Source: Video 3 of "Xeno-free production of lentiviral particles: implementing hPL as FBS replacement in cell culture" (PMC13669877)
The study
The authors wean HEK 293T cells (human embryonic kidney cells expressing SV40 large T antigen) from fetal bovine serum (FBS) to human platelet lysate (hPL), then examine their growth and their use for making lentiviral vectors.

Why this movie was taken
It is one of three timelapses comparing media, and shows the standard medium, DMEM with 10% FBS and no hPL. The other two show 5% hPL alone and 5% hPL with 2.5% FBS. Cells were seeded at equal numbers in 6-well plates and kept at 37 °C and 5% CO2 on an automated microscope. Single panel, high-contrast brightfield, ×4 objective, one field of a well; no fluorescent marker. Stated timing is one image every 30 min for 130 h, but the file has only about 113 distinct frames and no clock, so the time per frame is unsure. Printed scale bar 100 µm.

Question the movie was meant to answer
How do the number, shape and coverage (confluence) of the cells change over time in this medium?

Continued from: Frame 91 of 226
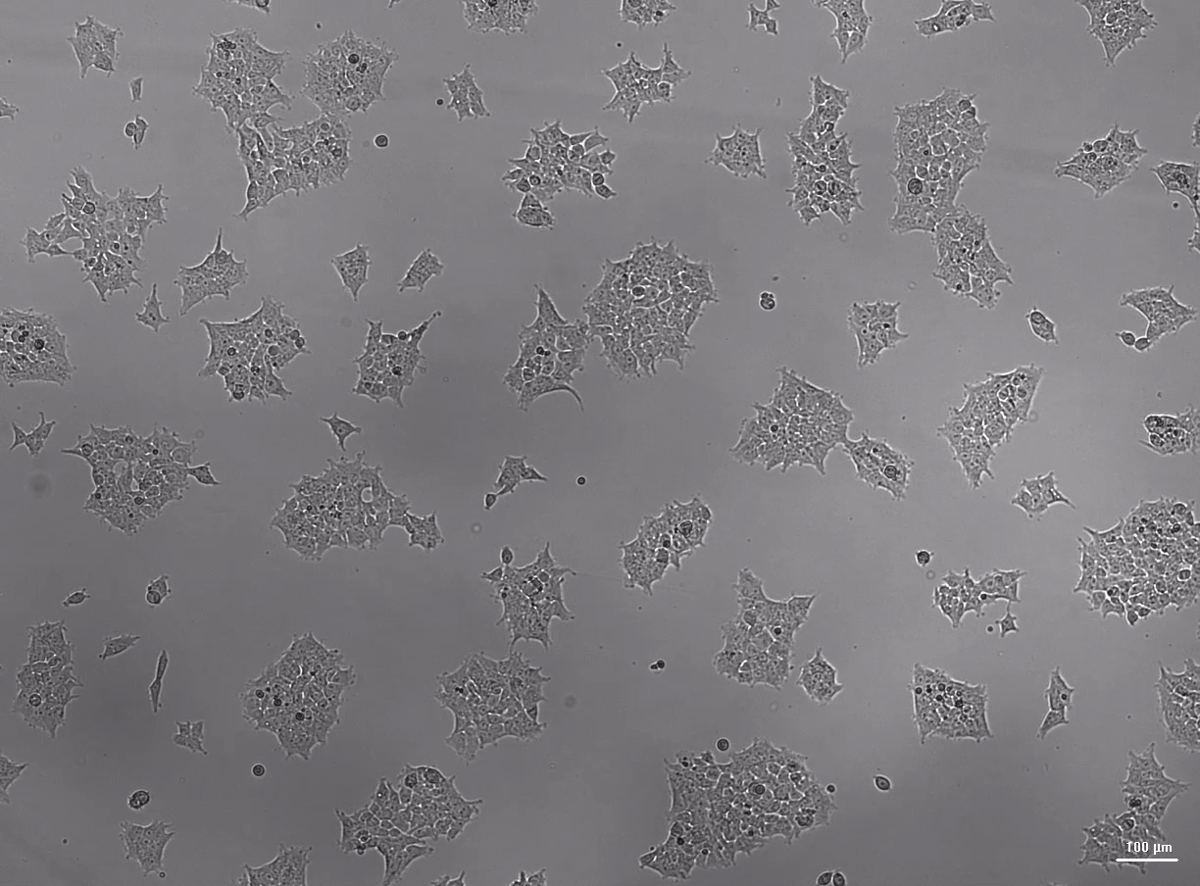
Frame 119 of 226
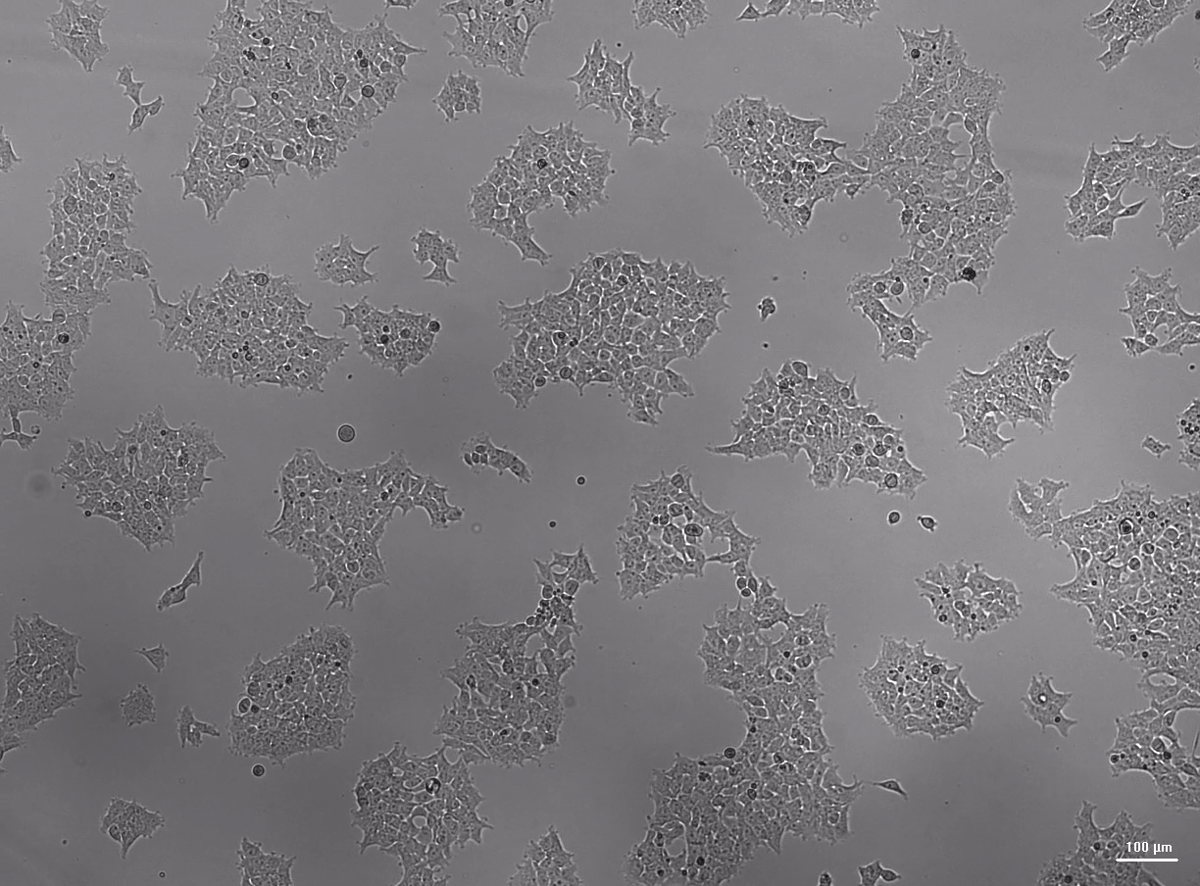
These HEK 293T colonies are linking into a branching network, because contacts now form faster than tension can round each merged sheet. In the upper right, the former neck between two colonies widens until they form one broad sheet, supporting the idea that remodelling follows contact. That sheet then meets a small island below, and finally the large colony beside it. Near the lower middle, three colonies join in succession, the newest through a thin chain of cells. Bare pockets remain where arms curve around, so compact outlines are not the general result.

Coverage is about 35%, up from 23%. A colony in the lower right stays separate yet broadens, again favouring division as a source, although flattening contributes.

Two single cells on the left give clear divisions: each rounds up and becomes two equal bodies by the next image, one after showing a dark bar like a metaphase plate. The lone body near the right that separates into two is probably the earlier compact pair reopening rather than a new division. Near the lower right, one cell becomes two joined by a thin thread, and the nearer is taken into the corner of the neighbouring colony while the thread still holds its partner.

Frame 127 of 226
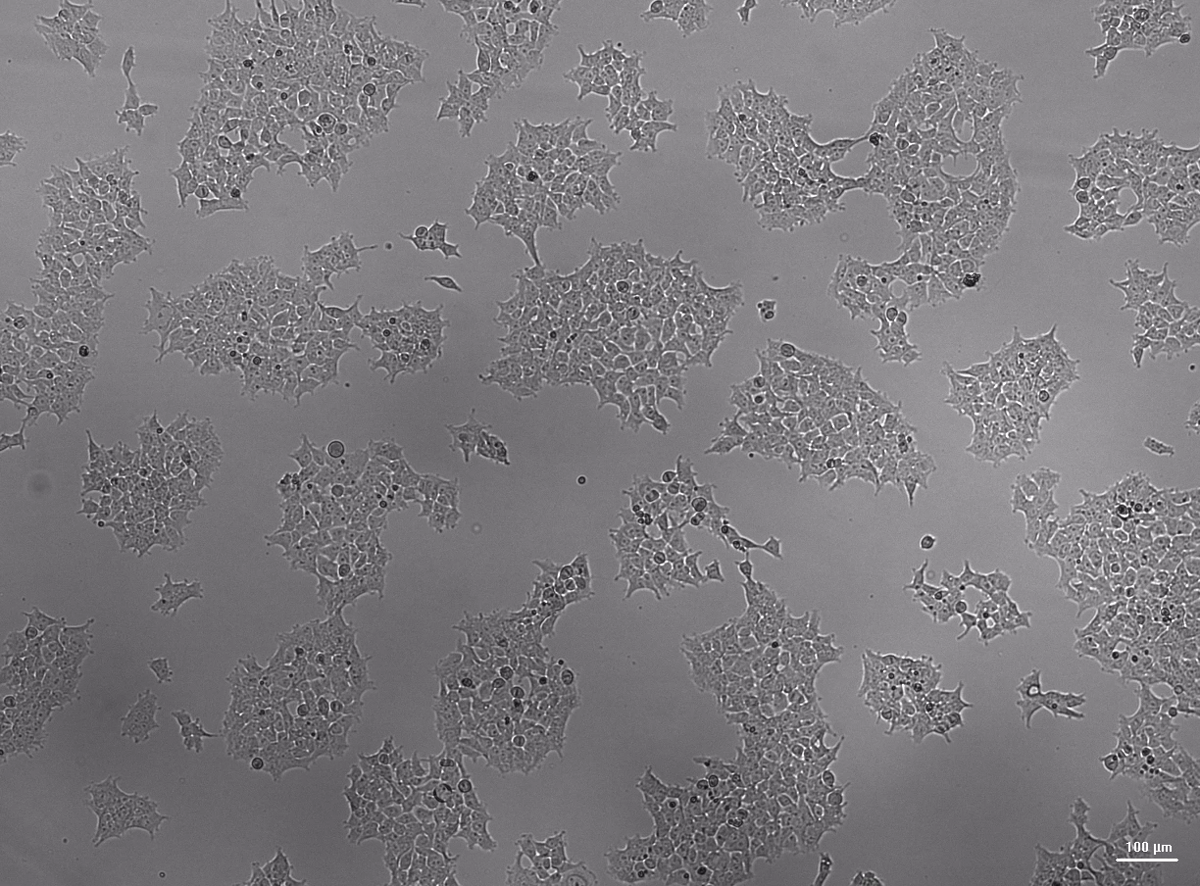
The HEK 293T colonies are still fusing, but their contacts prove reversible because outer cells pull on the plastic against the junctions that hold them together. At left, a large colony joins two smaller neighbours. A colony above the big central one reaches down a tapering arm until it touches it, and the two colonies at left-centre meet at a narrow neck.

Elsewhere tension probably wins. The small island near the large right-hand colony opens into a ring as its outer span widens, so its cells are probably pulled apart by a migrating rim, although death or rounding of inner cells could contribute. A small upper-left island sheds a spindle cell.

My earlier view that contact leads to steady widening was too strong: the upper-right seam has reopened between two strands, and the thin central chain has thinned and possibly parted.

Of two neighbouring single cells, one elongates and joins a colony's advancing corner; the other stays round and alone. Coverage rises from about 35 to 40%. No division can be followed in this short stretch, and one dark sphere that a colony edge reaches stays round without splitting.

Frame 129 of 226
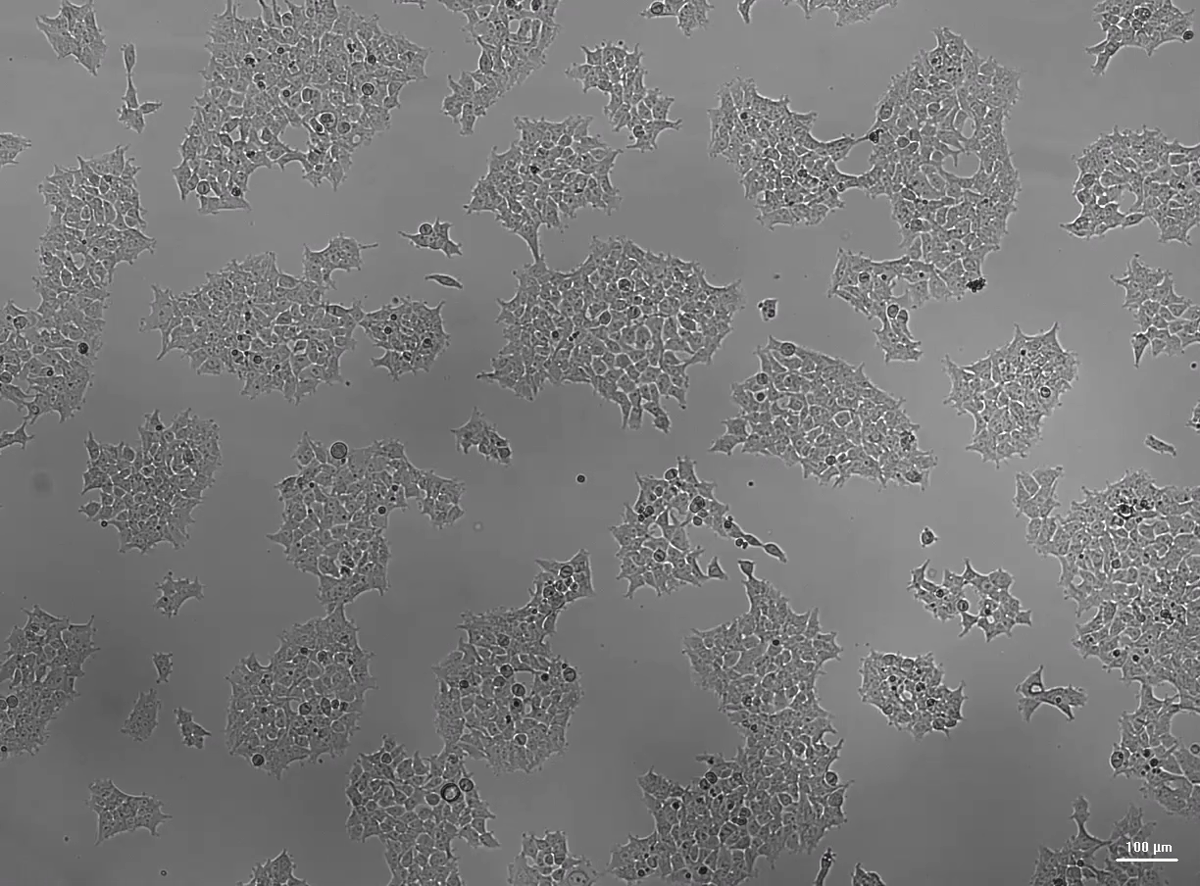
The HEK 293T cells have let go of the thin link between the small central colony and the large colony below it, which confirms that the chain I called possibly parted is now broken. The upper arm's angular end cell, which had been pointing away to the side, has become a spindle in line with its neighbours, while the facing cell on the lower colony has drawn back slightly and broadened into a wedge. Probably their shared junction was too small to bear the pull of two cells gripping the plastic, and once it was lost each reshaped under its own tension and remained attached to its own colony.

Wider contacts hold: the tapering arm still reaches the big central colony, and both upper-right strands persist without closing the gap between them. Contact width may therefore help decide which bridges survive.

One lone round cell on the right has become lumpy, which could be blebbing or early division. Coverage is essentially unchanged, as expected over so short an interval.

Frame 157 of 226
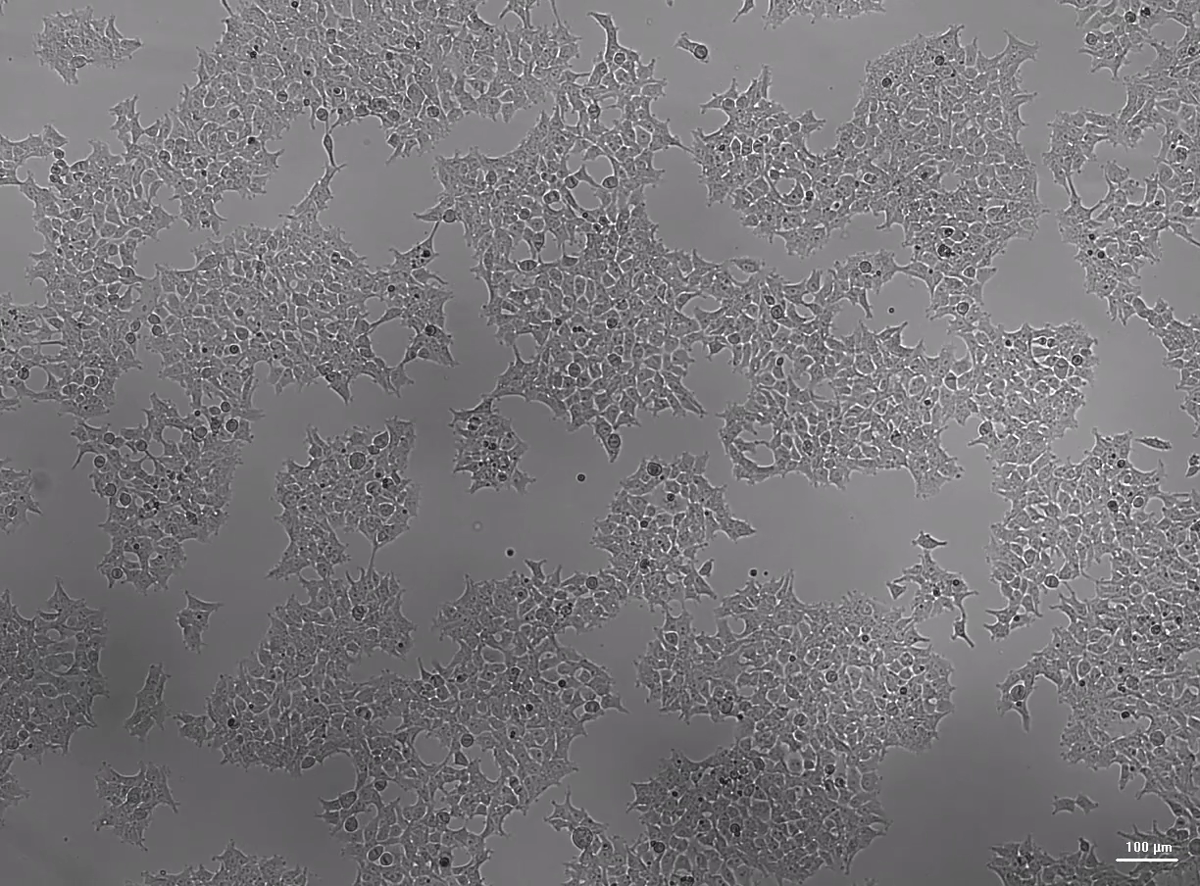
The HEK 293T colonies have crossed from scattered patches to a nearly continuous network, as expanding sheets run out of space between them. Coverage is about 58%, up from 40%. The tapering arm onto the big central colony broadens into a full-width junction, and the round island below meets its large neighbour at a narrow contact, then loses the seam. Both began narrow, so my idea that contact width decides survival was too simple; cells advancing from both sides, with division behind them, may matter more.

Gaps also heal: the upper-right seam closes, and the small central colony draws in its broken arm and fills its bay. The ring island instead breaks into fragments, one of which apparently joins the right-hand colony while another persists as a small patch.

Cells divide at the free edges and inside the colonies. One at a left-centre rim and one at a right-hand rim round up, show a dark bar or cleft, and are two bodies by the next image; others split in a small chain at upper left. The lumpy single cell briefly parts into two bodies, closes up again and becomes angular, which argues against death.

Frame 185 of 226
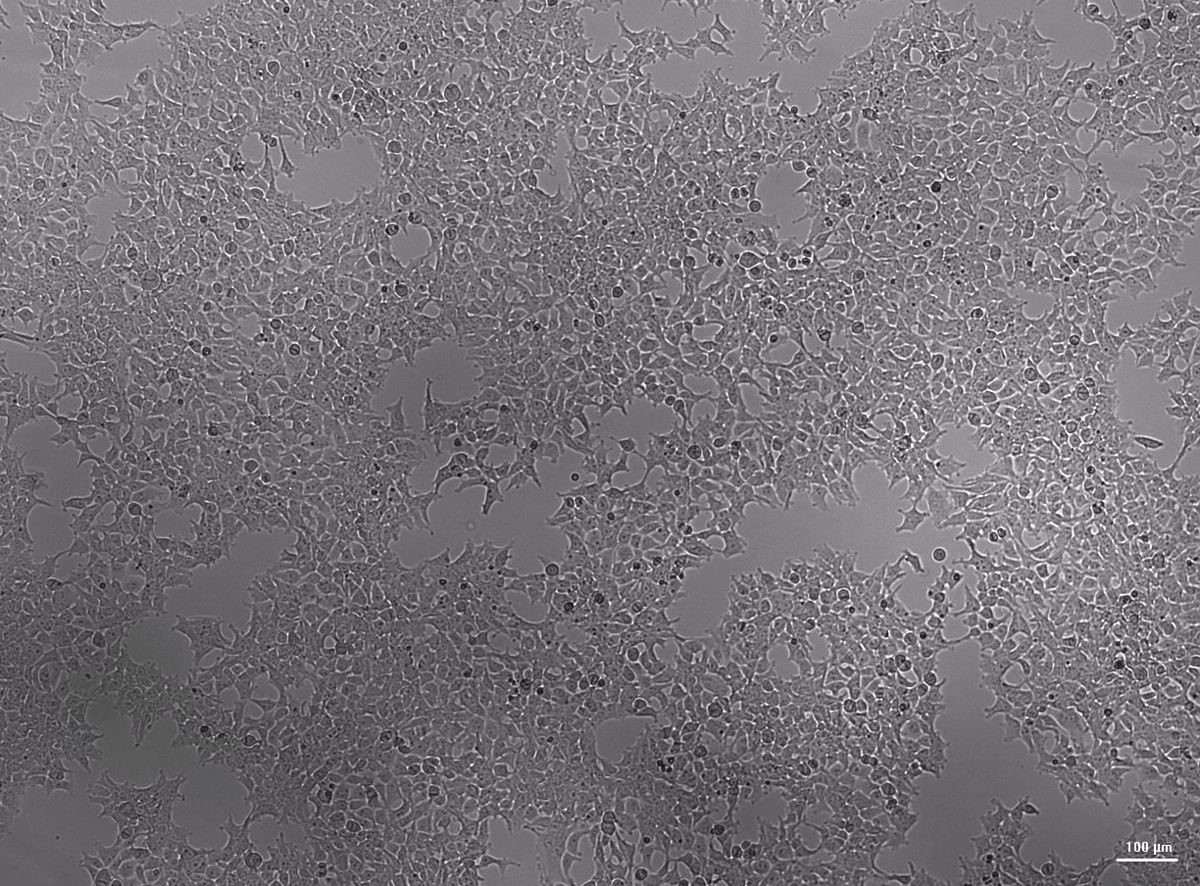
The HEK 293T colonies have become one perforated sheet, so the bare plastic, rather than the cells, is now what is divided into patches. Coverage is about 80%, up from 58%. Because cells within the sheet look no larger or flatter, proliferation must supply most of this gain, with outer cells crawling into free space. Large T antigen's block on Rb and p53 would help crowded cells keep cycling. Some of the round cells are mitotic: one at the rim of a pocket rounds up and is two cells by the next image, and another inside the sheet shows a dark central bar like a metaphase plate. Others could be dying.

The channel between the left and central colonies closes along most of its length, leaving a pocket, and the small central island joins its neighbours through spiky strands. Closure is uneven: a slender bridge at upper left is lost and its pocket only shrinks, while small holes open within the lower-right sheet, probably where tension parts junctions.

The ring-island remnant loosely bridges its two neighbours, but the link is again thin and includes rounded cells. One spindle-shaped cell near the right edge remains alone throughout, so space and serum do not guarantee growth.

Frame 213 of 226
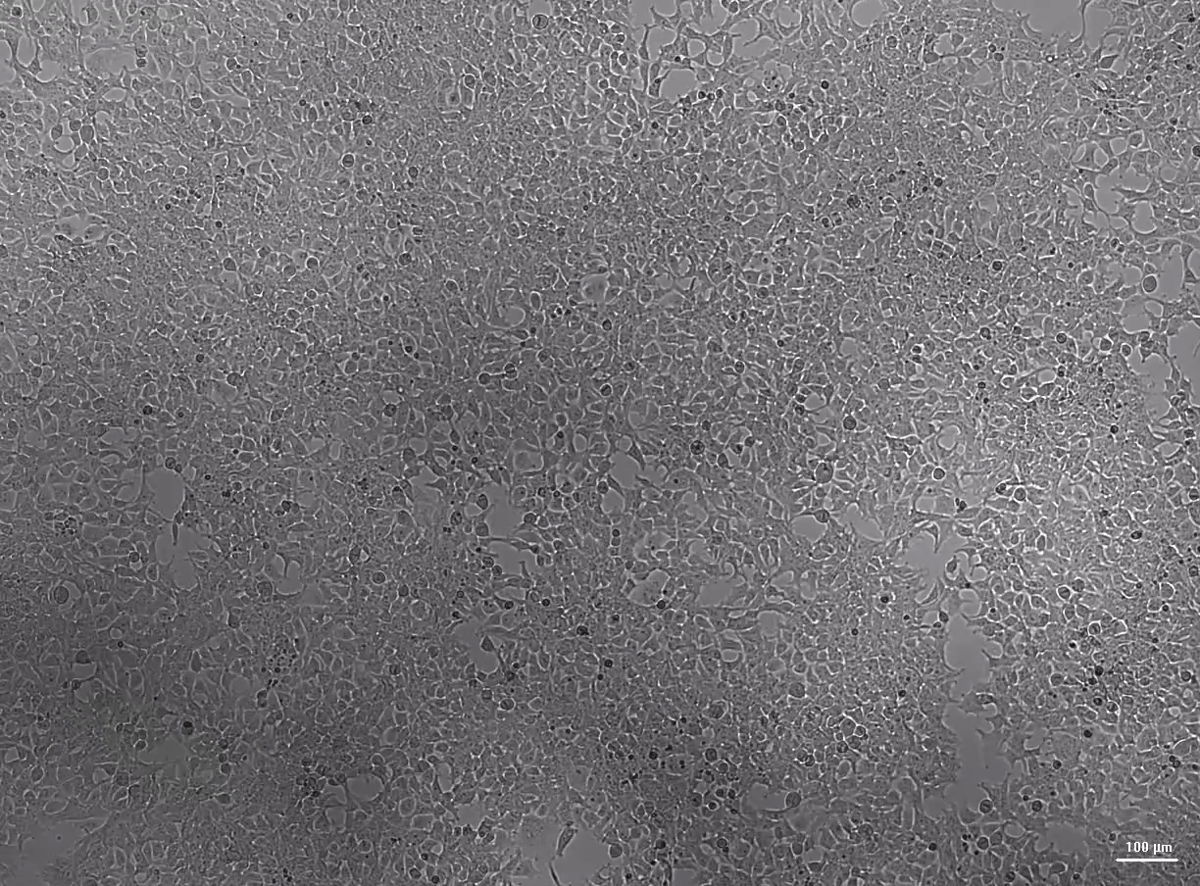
The HEK 293T cells are sealing their sheet, so coverage is approaching its ceiling, at about 94%, up from 80%. The large gap in the right half first narrows as spiky fronts advance from both sides. Spindle-shaped cells then cross it and divide it into pockets, most of which fill. Rim cells probably crawl by actin-driven protrusion, while division supplies extra cells; the sheet interior looks at least as tightly packed, so stretching alone is unlikely.

Closure remains uneven. The upper-left pocket fills, but the lower-right channel only narrows, and a gap on the left is clear at the end where the sheet had looked almost closed, perhaps because tension parted its cells. The ring-island bridge, which I called thin, has held and gained cells. The lone spindle can no longer be distinguished where the advancing sheet reached it.

Cells still divide as space runs out: one within the ring-island bridge rounds up and is two bodies by the next image, and another beside the lower-right channel does the same, so the gap is partly filled by cells born in it. Other dark round cells persist for many images without splitting and may be dying or lying loose on the sheet. From here, coverage will underreport growth, because cells can keep packing into a full sheet.

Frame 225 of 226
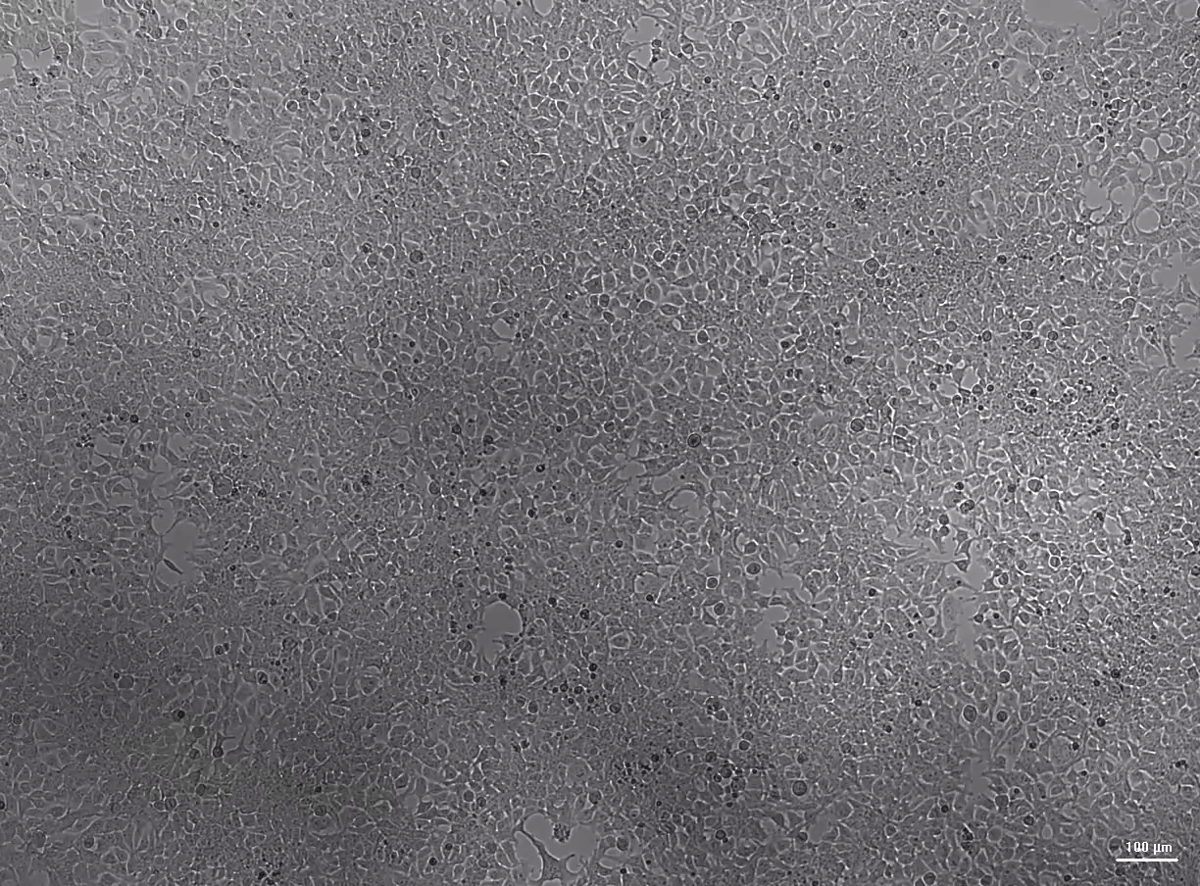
The HEK 293T cells have almost completed their monolayer, so further growth must increasingly be by packing rather than spreading. Coverage is about 97%, up from 94%. Spiky fronts from both sides close most of the lower-right channel, its lower stretch filling while small pockets remain above, and the gaps along the right edge narrow as cells bridge them. The interior is a dense mosaic of small, mostly polygonal cells, whereas cells beside gaps stay spindle-shaped or angular, so shape probably depends on whether neighbours or free plastic surround a cell.

Sealing is still not one-way. The left gap persists, crossed by thin cells, and a spiky gap below the centre has become a hole with a smooth, rounded edge, probably held open by tension or left by detaching cells.

Crowding has not stopped the cell cycle: a cell deep in the lower sheet and one beside a remaining gap each round up and become two equal bodies, the second in the last image. Dark round cells and clusters of small dark bodies also persist, and some clusters could be apoptotic fragments. In 10% FBS, this field thus goes from sparse cells to near confluence while still dividing.

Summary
HEK 293T cells grip serum-coated plastic through integrins, hold one another probably through N-cadherin, and keep cycling because large T antigen disables Rb and p53. Times are nominal: at 30 min per distinct image, frame 33 is about 8 h and frame 225 about 56 h, leaving out a recording break between frames 33 and 35 that all three wells share. That break is worth roughly 15 to 20 images of change; if the run lasted 130 h, images are probably about an hour apart.

In frames 1–33 the cells attached, extended and retracted processes, divided, and met to form islands, with little gain in area. Colonies then broadened and fused (frames 35–119), their outer cells pulling while inner contacts held. Networks joined by frame 157 and became a perforated sheet by frame 185. By frame 225 the sheet was almost sealed. Divisions can be followed from the first images to the last: a cell rounds up, sometimes shows a metaphase-like bar, and is two equal bodies an image later.

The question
Coverage is answered best: 6% (frame 1), 7% (33), 11% (35), 23% (91), 40% (127), 58% (157), 80% (185) and about 97% (225). From frame 35 to 157 it doubles about every 24 images, which is 12 h at 30 min or nearer 24 h at an hour per image. Shape is clear too: round and spindle-shaped singles become spiky islands, then a mosaic of small, mostly polygonal cells, with elongated cells beside gaps. Number clearly rises, but clumps prevent counting, and separate bodies fall from 287 to 131 by frame 35 through merging. The companion wells behave differently: with 5% platelet lysate alone, coverage peaks near 54% and falls to 35% as cells draw into dense cords, and with 2.5% serum added it reaches about 88% with rounded holes. Those wells began somewhat fuller (10% and 9%), and each is one field.

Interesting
Cells gathered into islands while still dividing (frames 3–33). Early colonies may therefore be mixtures of sisters and strangers rather than clones, which matters for seeding and cloning. I am confident of both processes, less of their shares, because the break ends tracking. Mixing two fluorescently tagged lines and scoring mixed colonies would test it.

Cell bridges broke and holes opened while the sheet was closing (frames 127–129, 185, 213). In platelet lysate alone such retraction wins outright, so serum may tip the balance toward holding the plastic. I am confident in the reversals, not the cause; death or detachment could also open holes. Low-dose blebbistatin, stronger plate coating and a death dye would separate these.

Isolated cells divided, yet some sister pairs pulled back into one compact body (frames 79–91), whereas a lone spindle stayed single from frame 127 until the sheet reached it. Being alone therefore does not stop division, but it may hide it. Tracking nuclear-labelled cells with a cell-cycle reporter would show which single bodies are pairs and which cells have stopped cycling.

